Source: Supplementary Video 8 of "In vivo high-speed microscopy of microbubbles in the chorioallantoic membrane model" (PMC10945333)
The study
The authors inject Definity microbubbles into a vein of the chorioallantoic membrane (CAM) of living duck embryos grown outside the shell (experiments on days 11-13), drive the bubbles with a single 5 ms focused ultrasound pulse at about 1 MHz (0.5-3.5 MPa across the study), and film how bubbles, vessel walls and blood behave.

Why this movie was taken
It belongs to the longer-timescale observations, made with a second, slower colour camera (60 frames/s) sharing the view of the high-speed camera. It is single-panel brightfield at the single-vessel scale (40x water-immersion objective). There is no fluorescent marker; light passes through the CAM from below and red blood cells serve as the natural contrast in the vessels. The pressure used here, the moment of the pulse within the clip, the playback speed and a scale bar are not given; the paper describes the timescale only as minutes. The bright horizontal bands are not explained in the paper.

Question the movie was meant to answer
Over this longer timescale, do the vessels in view and the blood inside them change in any way, and if so where and for how long?

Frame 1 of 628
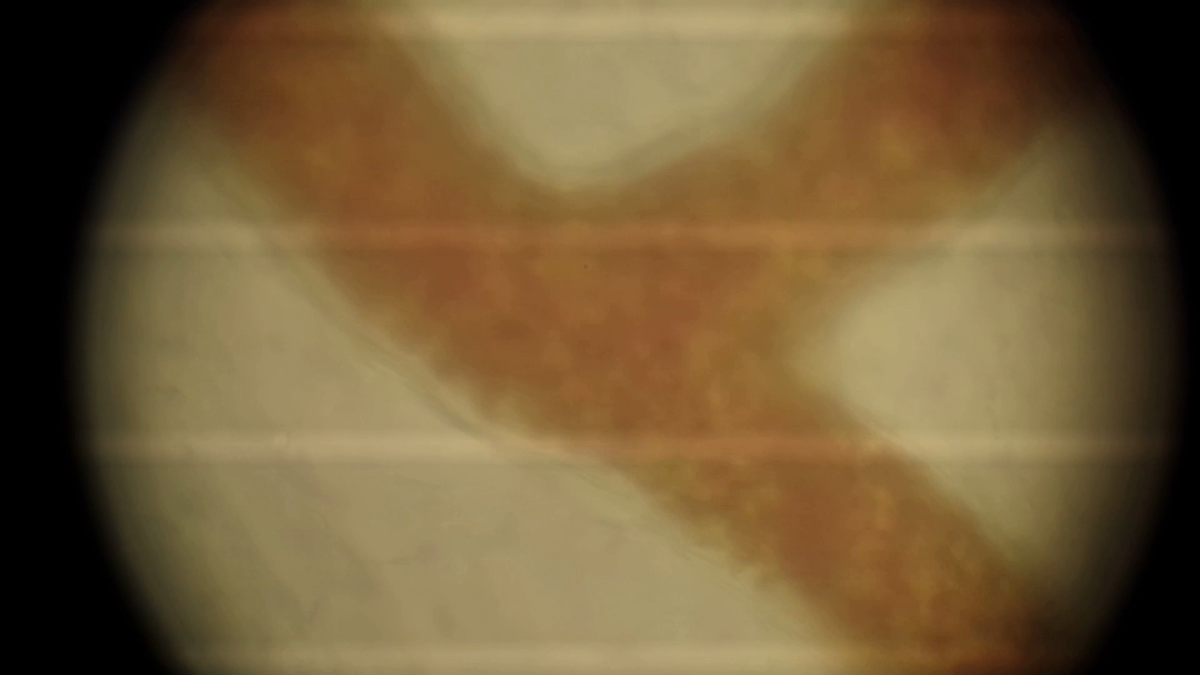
Three vessel limbs of the duck embryo's chorioallantoic membrane meet at a Y-shaped junction, all filled with blood. The CAM is the embryo's respiratory organ: its arteries and veins serve a dense capillary bed where nucleated red cells exchange gas, and the embryonic heart keeps blood moving through it. In vessels this wide, an endothelial lining with thin outer support typically holds the blood in while the wall bears pressure and shear.

Haemoglobin absorbs the transmitted light, so the red cells mark the lumen. They form a dense, mottled column that continues through the junction into every limb. Along the outer wall opposite the side branch, a fine contour runs just outside the ragged edge of the column, probably the vessel wall with a cell-poor plasma layer inside it. The surrounding stroma is pale, with no pool of red cells, so I see no haemorrhage, and no limb looks emptied or blocked. One frame cannot show flow or its direction, nor whether the pulse has already been given.

Injected microbubbles, not identifiable here, would oscillate or collapse under ultrasound and push and pull on the endothelium. The experiment asks whether that stress then alters vessel calibre, flow, clotting or leakage.

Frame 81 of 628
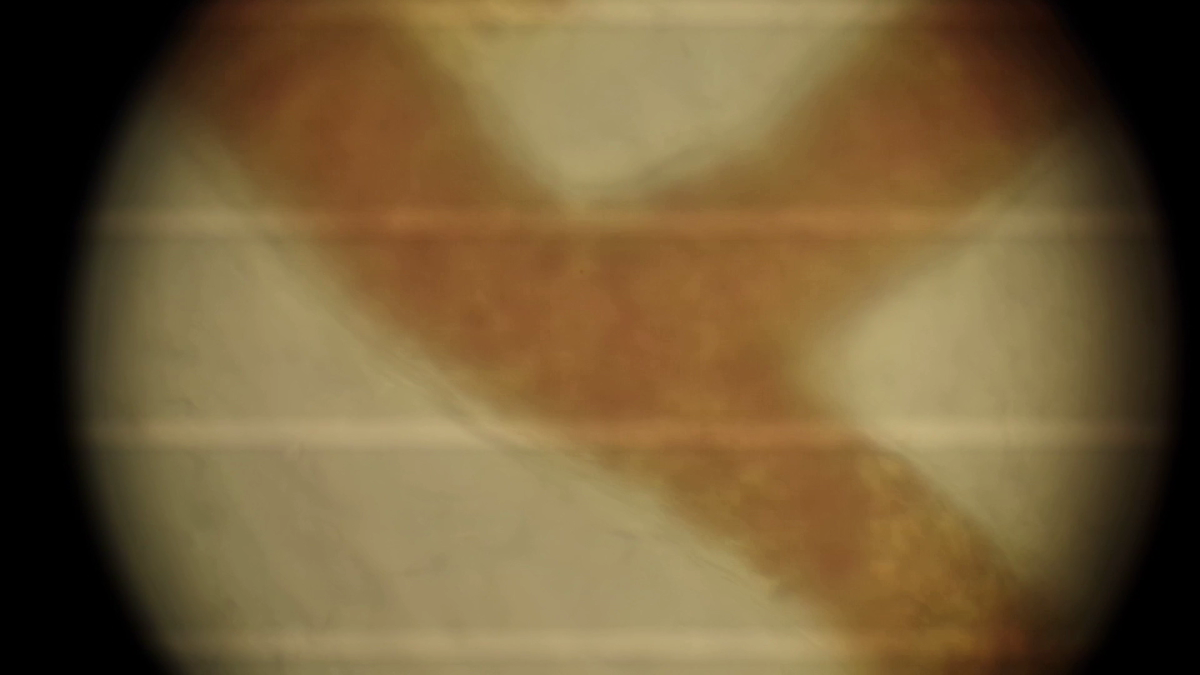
Escaped red cells are probably creeping into the stroma between the two upper limbs. A thin film tinted like blood enters this previously clear tissue where the upper-left limb meets the edge of the field; it is faint by about frame 31, distinct by about frame 54, and by frame 81 extends along that limb's inner wall and partway toward the opposite limb. Because it looks paler than the lumen, it is probably a shallow layer of cells. Gradual spreading from the field edge fits blood pushed by vessel pressure through a breach that lies out of view, perhaps opened by bubble activity, so the visible part may be only the margin of a larger leak. Refilling of overlying capillaries is another possibility.

Within the vessels, the mottling is almost wholly replaced within a couple of frames while the stroma pattern persists, so the red cells are still moving, though I cannot follow them well enough to read direction or speed. All three limbs stay filled, with no obvious clot or convincing calibre change: tissue on the two sides of the lower limb keeps its spacing. If the film is a leak, the pulse has probably already been given.

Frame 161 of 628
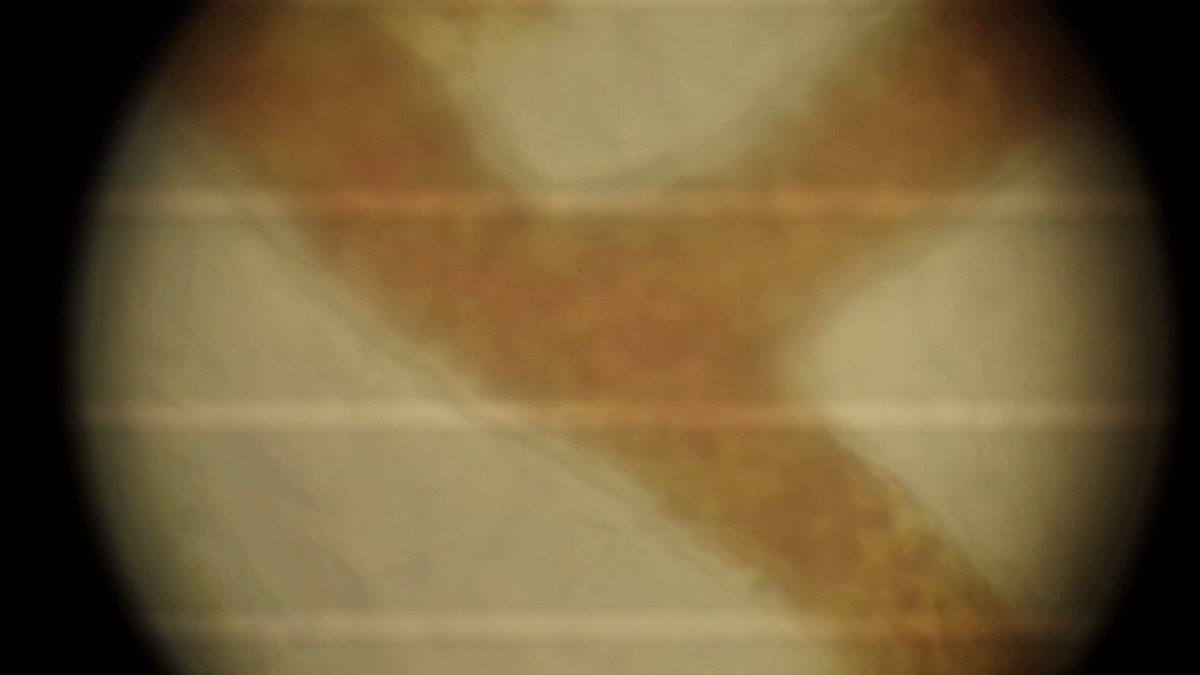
The vessels begin to narrow while blood still moves through all three limbs. The blood-filled width of the upper-right limb, the junction and the lower limb falls to about nine tenths of its starting value; the upper-left limb does not yet clearly follow. The stroma on the two sides of the lower limb moves closer together, so at least part of this is a real drawing-in of the vessel rather than red cells leaving the wall. Smooth muscle could be tightening, or the wall could be recoiling as pressure inside falls; the movie does not separate them.

The red-cell column also turns paler and more yellow, mainly at the junction and in the upper limbs. A thinner vessel puts less haemoglobin in the light path, although fewer red cells or a change in oxygenation could add to it. The mottling keeps rearranging, which argues against stasis, and no clot is apparent.

The blood-tinted film beside the upper-left limb looks a little denser and more mottled but has barely advanced. If it is extravasated blood, little is now entering the visible patch, though its source may still lie out of view.

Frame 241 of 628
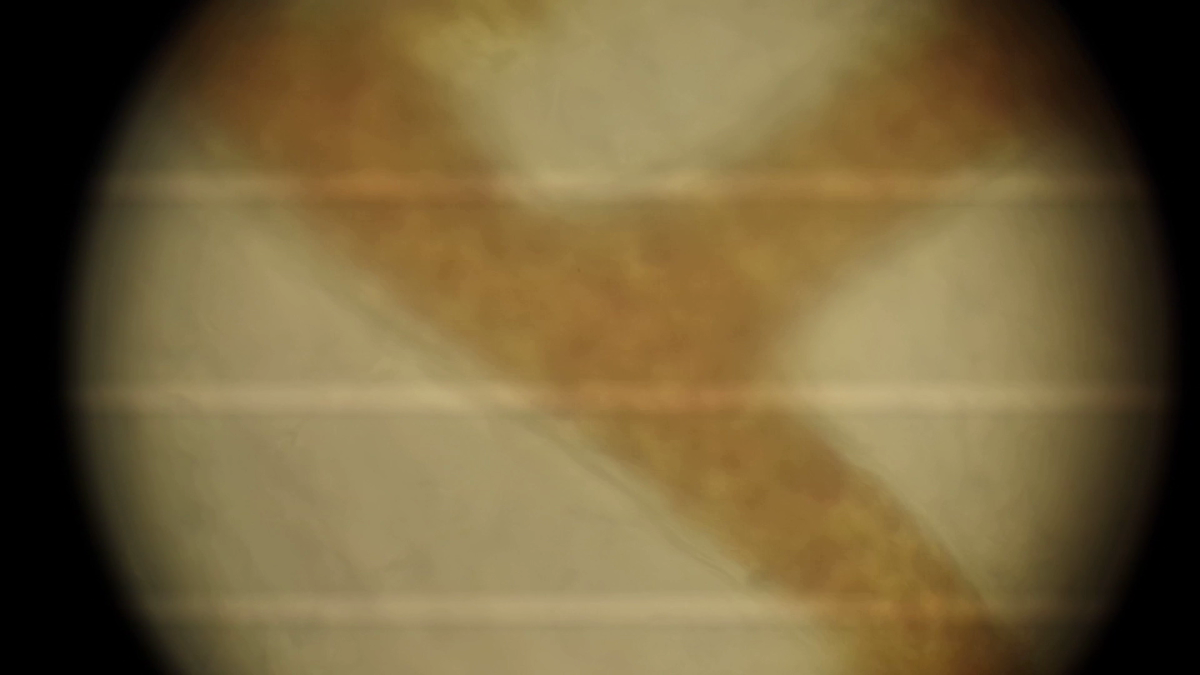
The vessels keep narrowing. The blood-filled width at the junction and in the upper-right and lower limbs is now about four fifths of what it was at the start, and the tissue on either side of the lower limb has moved closer by about as much as the column there has thinned. The wall contour along the outer side travels inward with the red-cell edge and the gap between them stays the same, so the vessel itself is shrinking around its blood. A rise in wall tone or a fall in distending pressure would both do this.

The column becomes yellow-brown, now in the lower limb as well, while the surrounding stroma keeps about the same brightness, so an exposure change is unlikely. A shorter light path through the narrower vessel explains part of it; at the junction the paling outruns the narrowing, so flattening of the vessel, fewer red cells or changed oxygenation may contribute.

The mottling still rearranges, so the blood has not stopped, though speed and direction remain unreadable. The suspected leak persists beside the upper-left limb with at most slight spread, and no clot is apparent.

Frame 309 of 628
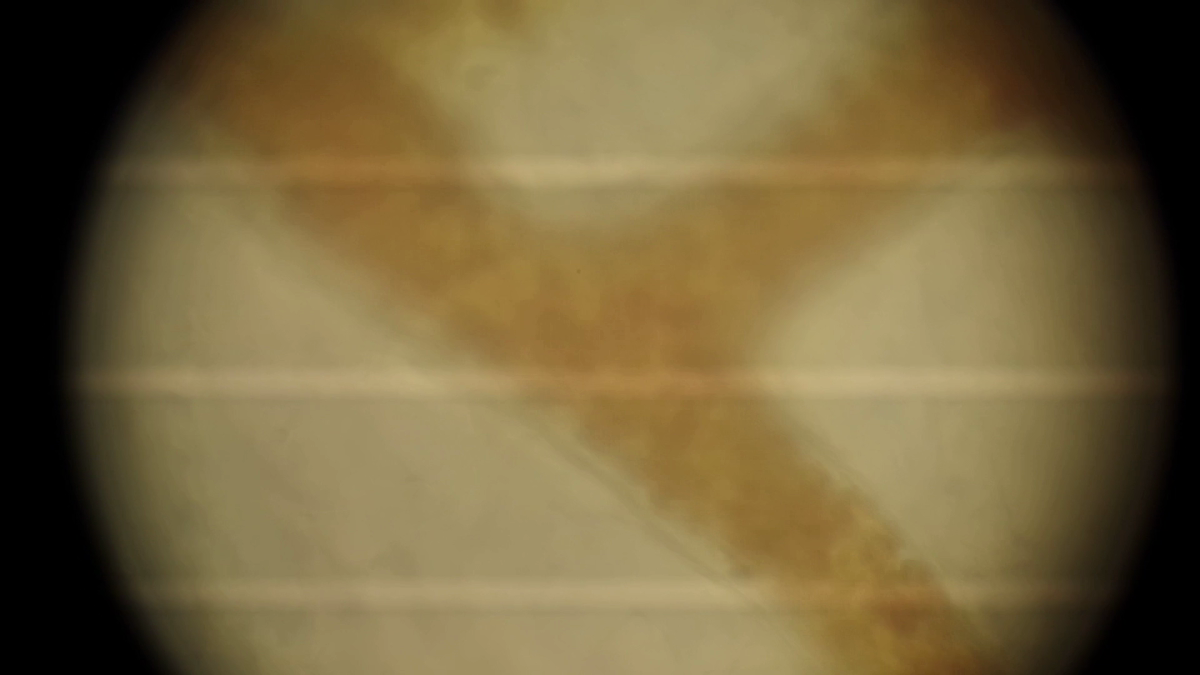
Narrowing continues at much the same slow pace, and the upper-left limb now joins in slightly. The column at the junction and in the upper-right and lower limbs is down to about three quarters of its starting width, and the stroma on either side is being drawn in with it. The apex between the two upper limbs advances toward the junction mainly because the tissue between the limbs moves with it, rather than because red cells have withdrawn from a fixed wall. A similar response in three connected limbs points to something they share, such as falling pressure or a constrictor signal, rather than one local injury.

The blood becomes more uniformly yellow-brown, with the redder patches shrinking to a core near the start of the lower limb. The thinner column accounts for part of this; mixing of unequal streams, oxygenation or focus could add to it.

The edge of the column at the apex looks hazier, which could be slight defocus or thickening of the contracting wall. The mottling still changes, arguing against stasis, and the suspected leak neither clearly spreads nor clears.

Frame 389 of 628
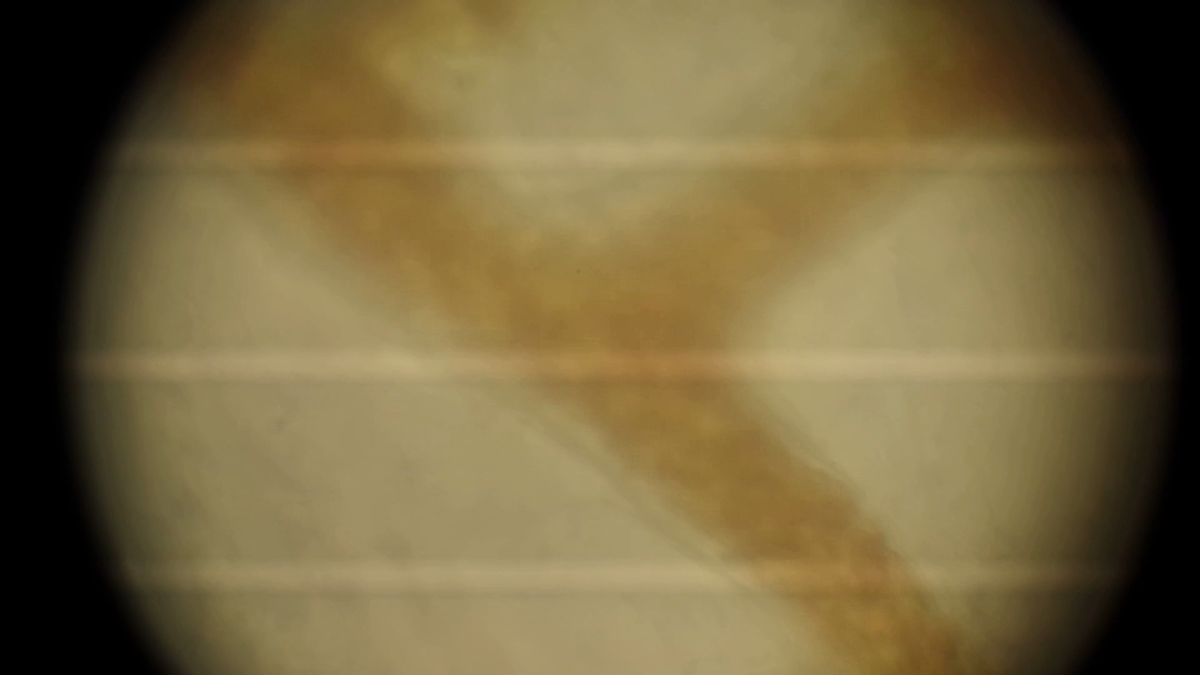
All three limbs are now clearly narrower, and blood still moves through them. The upper-right limb, the junction and the lower limb carry columns about two thirds of their starting width, and the upper-left limb about four fifths. The tissue beside them keeps closing in, and the outer wall contour of the lower limb shifts inward together with the red cells once a brief wobble of the whole tissue is over. This coordinated shrinkage fits constriction or loss of distending pressure across the network, and does not need a growing plasma layer.

A pale, hazy margin remains along the inner edges of the upper limbs. It could be wall thickened by shortening around a smaller lumen, or a little plasma; defocus limits the distinction.

Redder and yellower patches still shift within the junction and lower limb, so unevenly mixed blood is passing, but the overall colour keeps paling as the column thins. The rearranging cells argue against stasis, though their direction cannot be followed. The suspected leak persists without clear spread or clearance, and no clot is apparent.

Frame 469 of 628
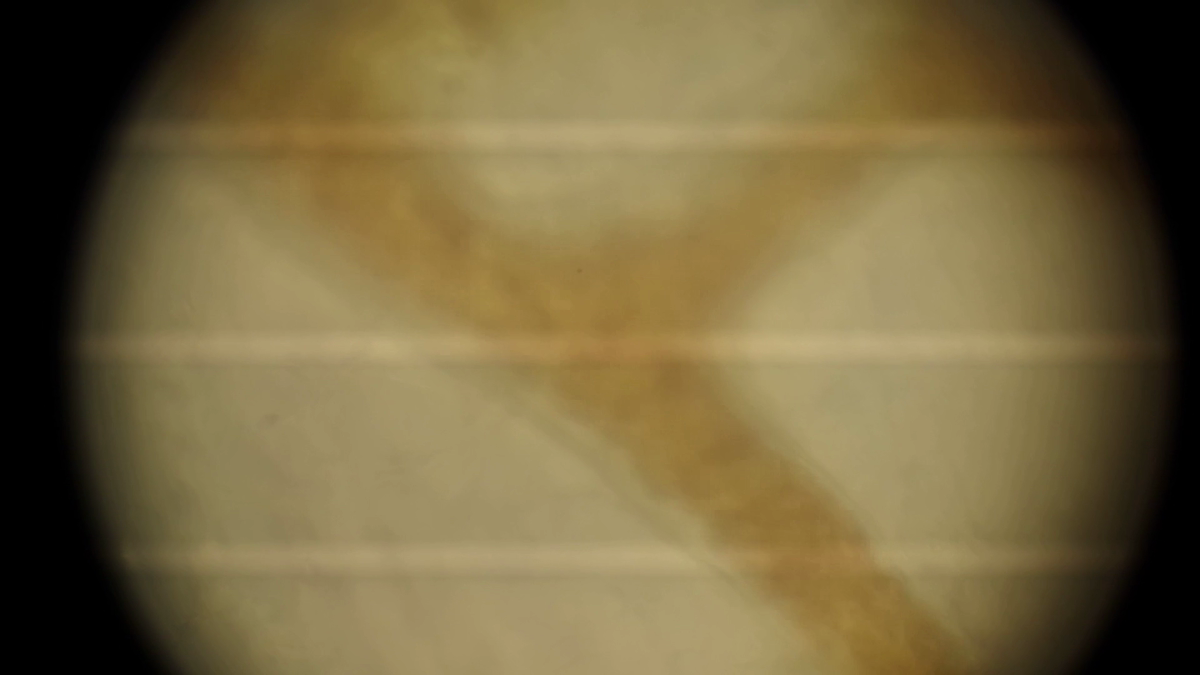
The upper-right limb narrows most over this interval, to about half its starting width, while blood still passes through every limb. The lower and upper-left limbs narrow a little more and the junction holds near two thirds. The tissue around the lower limb continues to move together, and its outer wall contour stays at a constant distance from the red cells, so that limb is narrowing as a whole vessel.

Along the inner side of the upper-right limb the column retreats further than the neighbouring tissue moves, so the pale margin there does widen. As a vessel constricts, its wall must thicken to keep the same volume, which could fill that margin. A cell-poor plasma layer or a coating of thrombocytes (the nucleated avian counterpart of platelets) remains possible, and defocus blurs the distinction.

Darker clumps of cells come and go in the lower limb, so blood is still moving and unevenly mixed; flow speed cannot be read here. The suspected leak beside the upper-left limb neither clearly spreads nor clears.

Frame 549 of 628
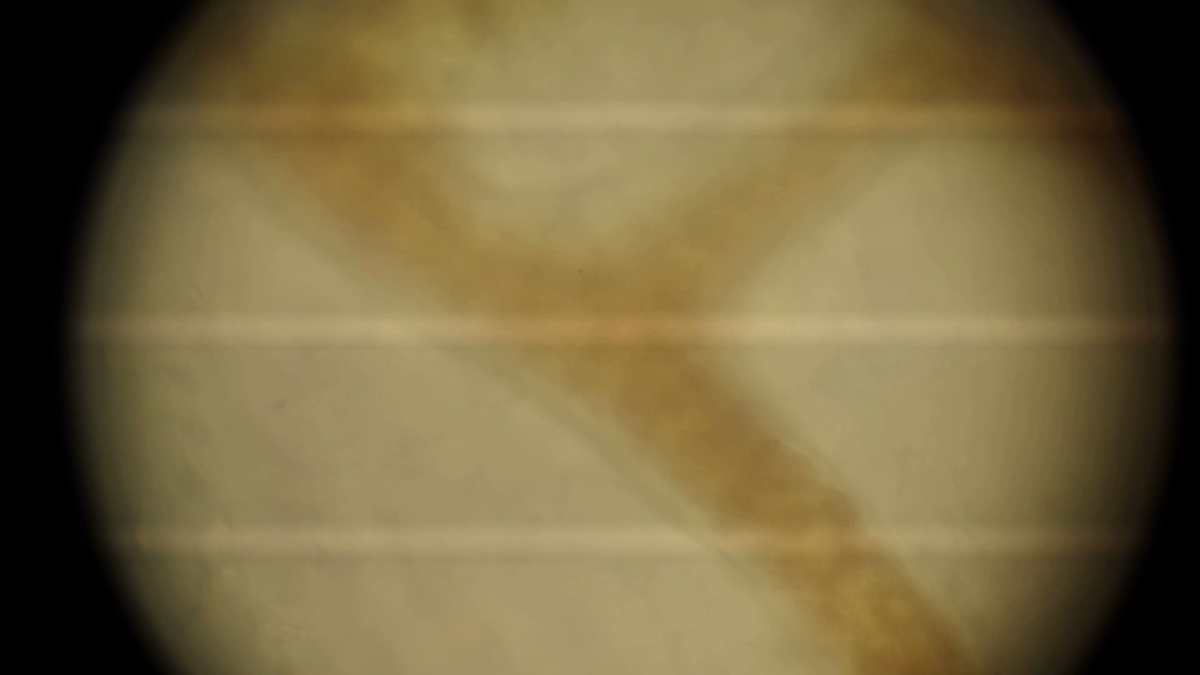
The network goes on shrinking around its blood. The upper-right limb is now a little under half its starting width, and the lower limb and junction are a little over half. In the lower limb the outer wall contour moves inward by about as much as the red-cell edge, so the pale strip between them keeps its width; a fine contour also lies just outside the column on the opposite side. The stroma on the two sides continues to converge. This makes constriction of the vessel the better reading there, with no need for a widening cell-poor layer, whether the wall is pulling actively or recoiling as pressure falls.

At the apex the hazy margin widens modestly, and faint arcs lie in it parallel to the column. They could be folds or layers of wall and perivascular tissue left around the shrunken lumen; a thin plasma or thrombocyte layer is not excluded. The upper-right limb also looks paler, as a thinner column should.

Cell clumps still rearrange, most clearly in the lower limb, so blood has not stopped. The suspected leak neither clearly spreads nor clears.

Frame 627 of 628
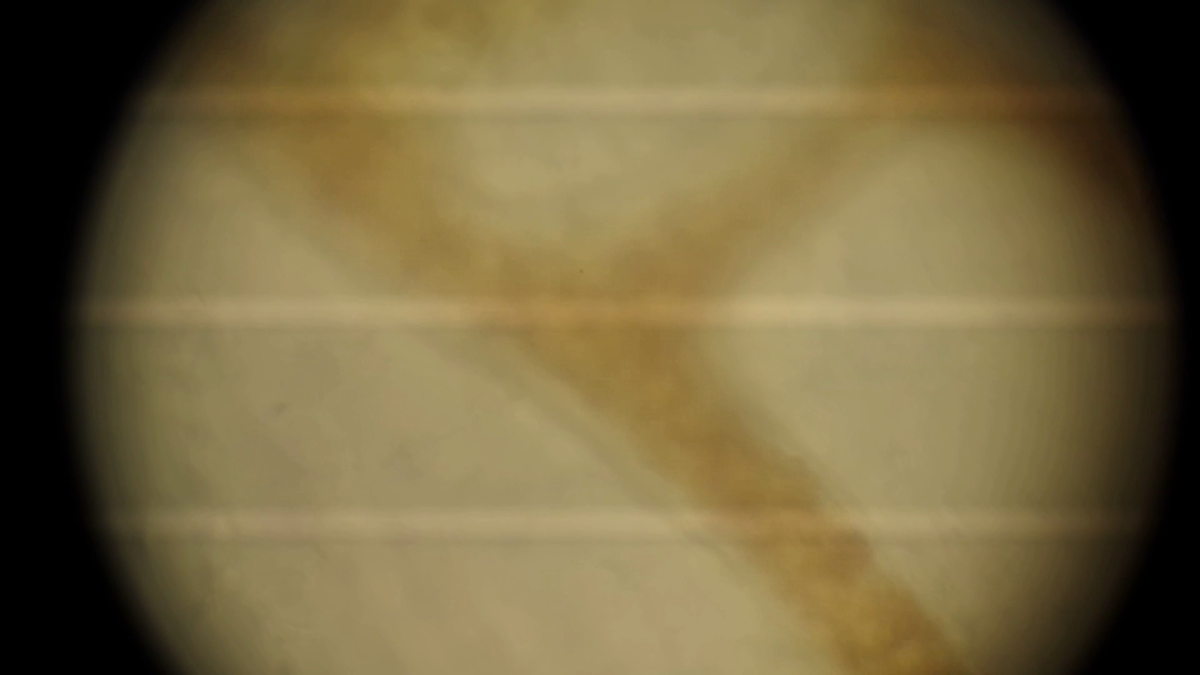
The vessels stay narrowed to the end of the clip, with no sign of reopening. The upper-right limb holds a little under half its starting width, suggesting that its narrowing is levelling off, while the other two limbs and the junction still shrink slightly: the lower limb and junction end near half, and the upper-left limb near two thirds. The wall contour along the outer side keeps the same distance from the red cells through the junction and lower limb, and the flanking stroma is still closing in, so these are contracted vessels rather than open ones with a widened plasma layer. The upper-right limb fades without narrowing much more, so flattening or fewer red cells may be adding to the effect.

Denser clumps come and go in the lower limb, which argues against stasis, and no occluding clot is apparent. The suspected leak persists beside the upper-left limb without clear spread, so any continuing escape into view is probably slow. Overall, the lasting change is a shared narrowing of all three limbs. Without a visible pulse or control, linking it to bubble-induced injury remains an inference.

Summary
The chorioallantoic membrane is the embryo's respiratory organ, and its larger vessels carry blood to and from a capillary bed. Red cells filled all three limbs of a junction at frame 1. A thin blood-tinted film then entered the stroma beside the upper-left limb from the field edge, distinct by about frame 54, probably escaped red cells; it grew little after frame 161.

From between frames 81 and 161 the vessels narrowed steadily. By frame 627 the blood-filled width was about half its starting value in the upper-right limb, lower limb and junction, and about two thirds in the upper-left limb. The stroma on the two sides of the lower limb came together by about as much as the column thinned, and the outer wall contour moved in with the red cells at a constant distance. This is narrowing of the vessel itself, not red cells withdrawing inside an open one. A thinner light path explains much of the paling; at the junction and in the upper limbs the paling exceeds it. Mottling kept changing, so blood still moved. Only frame numbers are reliable, because playback speed is unknown.

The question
Largely answered. All three limbs narrow, gradually and without recovery by the end; only the upper-right limb levels off. A probable leak appears beside the upper-left limb and persists. No occluding clot is apparent. The authors' supplement lists this clip as global vasoconstriction due to red-cell leakage downstream, outside the field, which fits narrowing shared by all limbs and a film arriving from the field edge.

The movie does not show the pulse, the source of the leak, flow speed or direction, or whether the wall contracts actively. Duration is only "until the clip ends", in unknown real time. With no control, it cannot by itself prove that bubbles caused the change.

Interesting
First, narrowing spans the whole junction. It could be active contraction spreading between wall cells or set off by substances from the leak, or passive recoil as the leak lowers pressure. I am confident of the narrowing and unsure of the cause. Isolated chicken allantoic arteries contract to serotonin and a thromboxane mimic but not to alpha-adrenergic agonists (PMC4568027), so clot-derived agents are a plausible guess if these are arteries. Pressure measurements, with and without a vasodilator, would test this.

Second, the pale margin at the apex and along the inner side of the upper-right limb widens somewhat more than the tissue moves. It could be thickened wall, plasma or a thrombocyte coating. I am fairly sure of the margin, not its content. Fluorescent plasma dextran and a thrombocyte label would distinguish them.

Third, a reddish-brown area seems to grow along the outer side of the upper-right limb at the field edge, clear by frames 469 and 627. Followed with the tissue, its tint hardly changes, so most of this growth is tissue being pulled into view as the vessels narrow. It may be part of the leak or another vessel segment; a wider field with a plasma tracer would tell.

